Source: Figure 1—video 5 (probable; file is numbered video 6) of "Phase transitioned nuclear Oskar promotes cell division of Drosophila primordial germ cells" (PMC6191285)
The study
The authors examine the physical properties of germ granules in living Drosophila embryos, including whether granule proteins exchange with their surroundings, and what the granules do in germ cells.

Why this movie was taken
It belongs to the fluorescence loss in photobleaching (FLIP) tests. The file number matches a caption for PGL-1:GFP in C. elegans, but the frames look like a four-minute recording of Drosophila germ plasm, most likely the control in which a 3 µm square placed outside the embryo is bleached continuously with 488 nm light. Whether the label is Vasa:GFP or Osk:GFP is unsure; both mark cytoplasmic germ granules at the posterior of early embryos (nuclear cycles 1 to 5). Single panel, confocal, one image per second, clock 0 to 239 s; the first five images are pre-bleach. Colours show fluorescence intensity (0 to 4095, blue low, red to white high), not different markers. No scale bar.

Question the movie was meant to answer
How does germ plasm fluorescence behave over four minutes of imaging when the bleached region lies outside the embryo?

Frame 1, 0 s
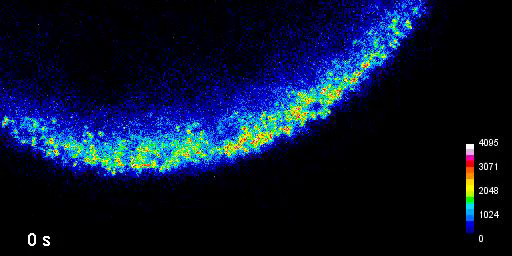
The early Drosophila embryo keeps its germ plasm at the posterior pole as a cortical layer of germ granules, membraneless condensates of protein and RNA. Oskar nucleates them and recruits the helicase Vasa, with Tudor, Aubergine and maternal mRNAs such as nanos; pole cells later inherit them and become the germline. At nuclear cycles 1 to 5 the embryo is a syncytium, so no membranes divide this cytoplasm and a GFP-tagged protein that leaves a granule could diffuse freely. FLIP exploits this: continuous bleaching of a small spot drains fluorescence from every granule that exchanges protein with the spot. Here the spot probably lies outside the embryo, so any loss should mainly reflect imaging itself, or scattered bleaching light.

Before bleaching, the tagged protein is concentrated in a crescent hugging the posterior cortex. It is most likely Vasa, because image size, display range and punctate look match the study's Vasa bleaching movie rather than its hazier Oskar movies. Crowded puncta, many at about half to three quarters of the display range, are probably granules or unresolved clusters. Dimmer signal lies between them and fades inward to a nearly dark interior; it could be soluble protein, small granules or out-of-focus light, and one image cannot say which. No pole buds are visible, consistent with the early stage. Whether the granules exchange protein cannot be judged from this frame.

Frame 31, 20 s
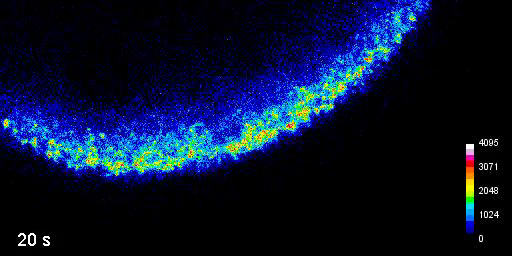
The germ plasm holds its organisation through the first roughly 15 s after bleaching should have begun. The layer stays anchored along the posterior cortex, and several bright clusters and isolated inner puncta remain recognisable, with no spread into the interior. Its total fluorescence falls by about 6% in 20 s, and the steepest part of this fall comes in the first few images, before the bleach spot is switched on. Imaging is therefore the likely cause, either true bleaching or the reversible dark state that GFP can enter (PMC4169462). No local dark patch or one-sided loss opens in the crescent, which fits a bleach spot outside the embryo.

Most of the layer slides along the cortex toward the right flank by up to about one granule width, while the left end moves least. Neighbours keep their order. A small turn of the embryo within its shell could carry the whole layer like this; bulk flow of the cortical cytoplasm could too.

Stable granules do not mean stable molecules: protein could enter and leave at equal rates without changing brightness, so this control gives only a baseline for exchange.

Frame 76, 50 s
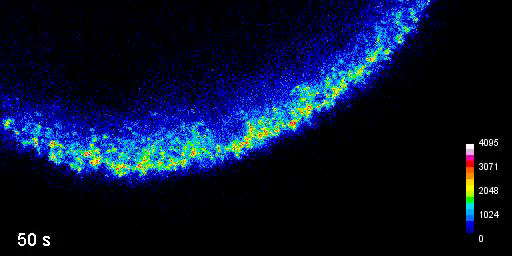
The germ plasm stays a cortex-anchored layer, and its granules keep nearly all their fluorescence about 45 s after bleaching should have begun. Many clusters can be followed throughout, and the layer neither drains from one side nor spreads into the interior. The whole layer loses only about 1% more since 20 s, so the early fall has nearly stopped and any imaging bleaching is now mild.

Individual clusters do not all behave alike. On the left flank, one cluster brightens by about 35 s and stays bright beside its already bright neighbour, while the granule at the far left end dims over the same period. Opposite changes like these argue against uniform bleaching as their main cause. Granules probably shift slightly in depth through the thin optical section; clustering or local protein gain is possible but cannot be separated here. The neighbours stay distinct, with no clear fusion.

Granules on both flanks and at the pole continue to slide the same way along the cortex, by less than a granule width. The layer travels almost as one rigid piece, which favours a turn of the embryo over independent granule movement or local cortical deformation.

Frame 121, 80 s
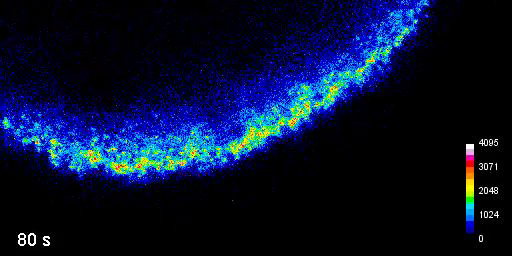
The germ plasm holds its granules in a nearly fixed arrangement, and they remain bright about 75 s after bleaching should have begun. A thin stretch near the middle of the posterior cortex, flanked by two thicker granule-rich regions, neither fills in nor widens. The granules therefore do not mix freely along the cortex on this timescale. In other work, long Oskar anchors germ plasm through cortical actin, which probably contributes here; slow diffusion of large granules in crowded cytoplasm could also suffice.

On the far right flank, granules against the cortex stay visible while several deeper ones become faint. This patchy change fits granules shifting out of the optical section, or slight embryo tilt, better than uniform bleaching, though mild bleaching may add to it.

The two bright left-flank neighbours now blur into one patch. Noise and overlap in depth could produce this, so it does not establish fusion. Granule stability still says nothing about molecular exchange.

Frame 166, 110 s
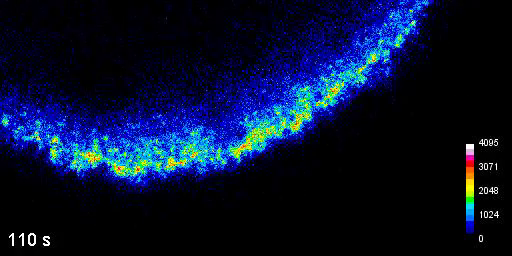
The germ plasm retains both its granules and most of their fluorescence about 105 s after bleaching should have begun. Flank clusters keep their places relative to one another, and the sparse stretch near the middle of the cortex stays sparse. Total fluorescence does not fall between 80 and 110 s, so imaging bleaching is now too slight to see. This is the baseline a bleach spot inside the germ plasm would be compared with, and by itself it says nothing about exchange.

The layer changes its outline instead. Dim signal outside the bright granule line of the far right flank, already present at 80 s, strengthens by about a fifth and levels off near 100 s. At the pole the outer edge of the layer also creeps outward by less than a granule width. The cortex may bulge slightly at both places, or a small roll of the embryo may bring a different depth into the optical section; new granule assembly is less likely because the added signal is diffuse and total fluorescence does not rise.

The two left-flank neighbours still read as one patch, with no clear rounding into a larger granule, so fusion remains unproven.

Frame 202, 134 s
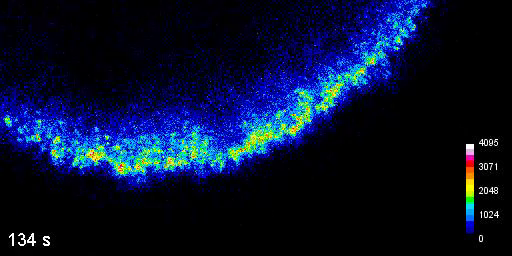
The germ plasm keeps its structure and its fluorescence about 130 s after bleaching should have begun, with no measurable loss since 110 s, but the layer starts to move. Granules on the left flank creep along the cortex toward the pole, those on the far right flank creep toward it from the other side, and the region right of the sparse stretch shifts outward. Each moves less than a granule width. Opposite movements of the two flanks cannot come from simple drift or turning within the image plane, so the cortical layer may be compacting slightly, or a roll of the embryo may be replacing granules in the optical section.

Neighbours still travel together: a lone granule on the inner side of the left-flank patch stays beside it, even though no membrane or crowd of visible neighbours confines it. Probably these granules are too large to diffuse far in crowded cytoplasm, or are loosely tethered; the movie cannot tell which. Clusters in the thicker right-hand region keep their irregular outlines, with no merging or rounding. Liquid-like granules could still do this if they rarely touch or lie below the resolution, so this does not reveal their material state.

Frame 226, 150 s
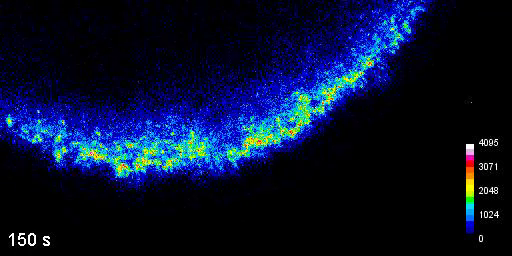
The germ plasm keeps its overall brightness about 145 s after bleaching should have begun, while its two flanks continue to move along the cortex toward the pole and the set of granules in view turns over. The right flank moves most, by up to a granule width since 134 s. The lone granule on the inner side of the left-flank patch fades by about 147 s, while a fainter punctum beside it brightens. Both are visible at 145 s, so this looks less like one granule jumping than like two moving out of and into the optical section.

In the thick region left of the sparse stretch, deeper granules become brighter from about 145 s, while some cortical clusters beside the stretch weaken. Uniform bleaching would not brighten granules, so depth movement is more likely, although local protein gain cannot be excluded. The turnover accompanies the flank movement, so both probably have one cause: a slight compaction of the cortical layer, or a roll of the embryo. The sparse stretch itself persists, so the layer's large-scale arrangement outlasts the appearance of individual granules.

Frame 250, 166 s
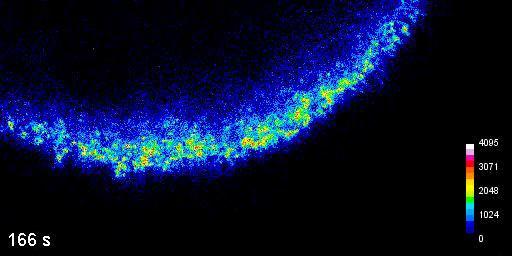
The germ plasm still holds about nine tenths of its starting fluorescence some 160 s after bleaching should have begun, while the movement of its flanks toward the pole reaches its limit near 162 s. Since about 110 s the left flank has come in by less than a granule width and the far right flank by more than one, shortening the layer in view by about 3%.

The mix of granules keeps changing. Several outermost cortical clusters left of the sparse stretch weaken, yet clusters deeper in that region stay bright or brighten slightly. On the right flank, one stretch of the granule line fades while a granule farther out along it becomes prominent by about 160 s and remains so. These mixed changes again favour movement in depth over uniform bleaching, although mild bleaching may add to the losses.

The sparse stretch now carries more signal, both at the cortex and in the dark pocket inward of it, which shrinks. Earlier notes that it does not fill no longer fully hold. No bright cluster visibly crosses it, so granules probably entered from another depth. Yolk or a lipid droplet may exclude granules from the remaining pocket, but the label cannot identify it.

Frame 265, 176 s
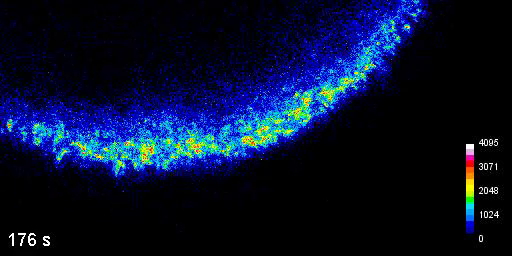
The germ plasm reverses its movement over these 10 s. From about 168 s the layer begins to shift inward at the pole, and granules on the right flank start to slide back along the cortex, away from the pole. The steps are small, a fraction of a granule width, so the change shows as a turn in direction more than a new arrangement. A cortex relaxing after slight compaction could do this, as could the embryo rolling back; the movie cannot decide.

The granules themselves change little and keep most of their fluorescence. The brightest clusters in the thick region left of the sparse stretch can be followed throughout, with the same neighbours and irregular outlines and no merging or rounding. The outermost cortical cluster in that region weakens slightly, continuing its earlier fading, while clusters just inward stay bright, which still suits a small depth shift better than uniform bleaching.

Dim signal still bridges the sparse stretch, and only a small dark pocket remains inward of it. The prominent granule on the far right flank also persists, so its appearance was not a brief fluctuation. Molecular exchange remains untested by this control.

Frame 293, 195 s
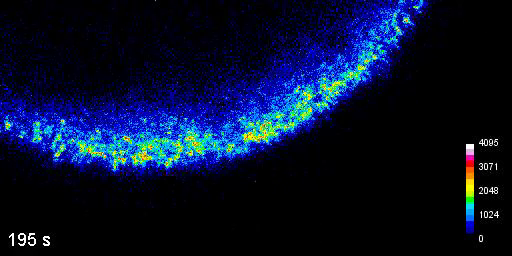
The germ plasm still holds most of its fluorescence about 190 s after bleaching should have begun, while the layer keeps shifting in the direction it took up at about 168 s. The cortex at the pole and its granules move inward, the prominent granule on the far right flank slides along the cortex away from the pole, and the left flank slides a little away from it on the other side. The right flank moves most. Much of this fits a turn and shift of the whole embryo, but the region around the sparse stretch also lengthens by about 3%. In embryos at cycles 4 to 6 the cortex is known to contract toward the middle of the egg and drive cytoplasmic flow (PMC10645513), so a cortical contribution is possible; the movie cannot separate the two.

In the thick region left of the sparse stretch, the brightest cluster loses only a few per cent and shifts its peak toward the cortex. The bright cluster just right of the stretch stays strong, so bleaching is slight. On the right flank, a narrow dark gap between two granule groups persists, so neighbouring groups travel together without visibly merging.

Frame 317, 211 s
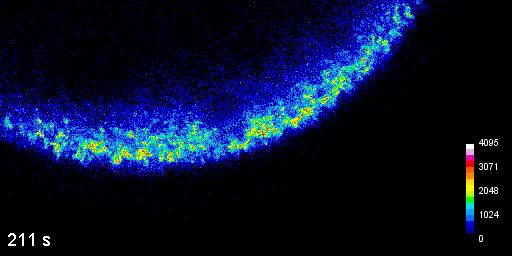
The germ plasm keeps most of its fluorescence about 205 s after bleaching should have begun, while the whole layer now moves inward, the left flank included. The right flank also keeps sliding away from the pole. Because all parts move together, a shift and turn of the embryo explains this stage best.

The small cortical cluster in the sparse stretch and the bright cluster beside it travel together. From about 203 s the small cluster strengthens and extends toward its neighbour, and by about 210 s the two nearly meet. Just inward, the dark pocket opens again. The granule pattern here again resembles that of the first two minutes, more closely than the pattern seen between 166 and 185 s. The original granules have therefore probably returned to the optical section, which argues against fusion or new assembly.

Left of the stretch, the deeper clusters weaken while the outermost cortical ones stay bright, the reverse of the pattern at 166 s, as expected if depth had shifted back. On the right flank, the narrow dark gap between granule groups remains distinct, so those groups still do not merge.

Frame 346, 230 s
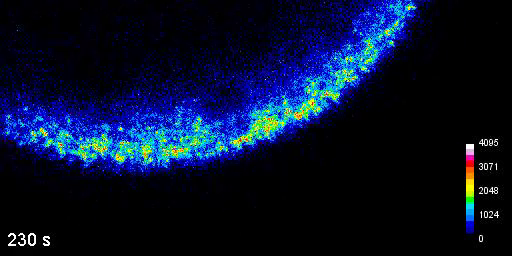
The germ plasm keeps most of its fluorescence about 225 s after bleaching should have begun, and its granules still shift together. Clusters near the pole move inward, and those on the right flank slide on along the cortex by more than a granule width, largely keeping their neighbours. That suits movement of the embryo or bulk cortical flow better than independent diffusion.

The small cortical cluster and its larger neighbour now form an almost continuous strip that lasts to 230 s. The strip stays elongated and irregular without rounding. In pole cells of later embryos, granules take 1 to 3 min to fuse and fusion has not been seen at earlier stages (PMC10128949), so granules returning to the optical section or packing closely explain the strip better. A small punctum also strengthens on its other side, so the cortical edge of the stretch is more populated, while the dark pocket inward remains.

Left of the stretch, one bright cortical cluster weakens as another strengthens. On the right flank, the dark gap between granule groups fades from about 225 s, again more like a change of depth than merging. Total fluorescence is steady, so imaging and scattered light now drain the granules hardly at all; exchange remains untested.

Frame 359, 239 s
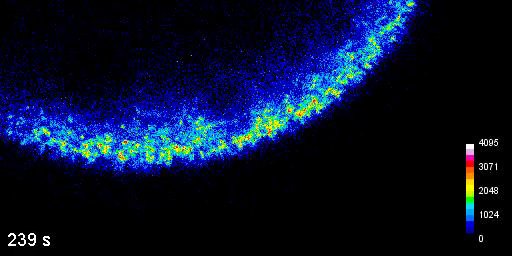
The germ plasm ends the recording still anchored along the posterior cortex, with most of its granule fluorescence intact about 235 s after bleaching should have begun. The layer as a whole has lost about 12% since the first image, roughly half of it in the first 20 s. Most of the rest went between 160 and 200 s, while the layer was shifting, so some of that loss is probably granules leaving the optical section or the field.

The strip at the sparse stretch and the large cluster beside it keep their irregular outlines and stay distinguishable, so close contact for about 30 s has not led to visible rounding or coalescence. That is too short to exclude slow fusion.

On the right flank, a deeper granule cluster dims from about 233 s, while cortical clusters next to it remain bright. So local a loss fits movement in depth better than uniform bleaching.

Dim signal between and inward of the granules persists. With the spot inside the germ plasm, the study's companion movie loses about a quarter to two fifths of its signal beside the spot and less toward the ends. Such graded loss points to protein exchange, which this movie alone cannot show.

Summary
The germ plasm is a cortical layer of germ granules, protein-RNA condensates organised by Oskar, which recruits Vasa. It lies at the posterior pole of an early embryo with no pole buds in view. The label is most likely Vasa:GFP, because the recording matches the study's Vasa bleaching movie. From 0 to 239 s the layer stayed against the cortex and kept about 88% of its fluorescence.

The layer moved in three phases while clusters largely kept their neighbours. Until about 50 s it slid along the cortex almost as one piece, then paused. From about 110 to 162 s both flanks moved toward the pole while many granules in view were exchanged for others. From about 168 s the movement reversed: the layer shifted inward, and the right flank slid away from the pole by several granule widths. Around the granule-poor stretch the original pattern then partly returned, with a strip of clusters joined by about 210 s without visible rounding. Most local fading and brightening was therefore probably movement in depth.

Dim signal persisted between granules, but a steady appearance cannot show whether protein exchanges between granules and cytoplasm.

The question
If the bleached square lies outside the embryo, germ plasm fluorescence stays largely intact over four minutes. Total signal falls about 12%: 6% in the first 20 s, steepest in the images before bleaching starts, then almost nothing to 150 s, then about 4% while the layer shifts. Imaging and movement explain this better than the bleach spot. No one-sided drain appears.

The movie answers as a baseline. In the companion movie, apparently Vasa:GFP with the spot inside the germ plasm, signal beside the spot falls by about a quarter to two fifths and at the far ends by 12 to 18%, so the loss is graded with distance. That contrast supports exchange of protein with the spot. The bleach site is not visible here, the movie's identity is inferred, and granules moving in depth limit the accuracy of the totals.

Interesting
1. Between about 110 and 162 s the layer in view shortened by about 3% as its flanks converged on the pole, and the pole lay outward of its starting place; then everything reversed. Simple drift or turning in the image plane cannot make opposite flanks converge. Cortical contraction and relaxation tied to the nuclear cycle is possible, since such contractions occur in cycles 4 to 6 (PMC10645513), but a roll of the embryo could mimic it. The movement is fairly certain, the cause is not. Imaging myosin, nuclei and the vitelline membrane together would test it.

2. A dark pocket inward of a granule-poor stretch partly filled at about 166 to 185 s, then reopened as the early granule pattern returned. Yolk or a lipid droplet passing through the optical section may exclude granules, or anchoring may be patchy. The return of the pattern is moderately certain, the cause of the pocket is not. Imaging yolk, lipid and actin in three dimensions would separate these.

3. Neighbouring clusters stay in close contact from about 210 to 239 s without visible rounding. They could be solid-like, tethered apart, overlapping in depth or simply slow: in later pole cells fusion takes 1 to 3 min (PMC10128949). The absence of visible coalescence is fairly certain at this resolution, its meaning is not. Fast volumetric super-resolution imaging would show true contacts, and photobleaching half of one large granule would test internal mobility.

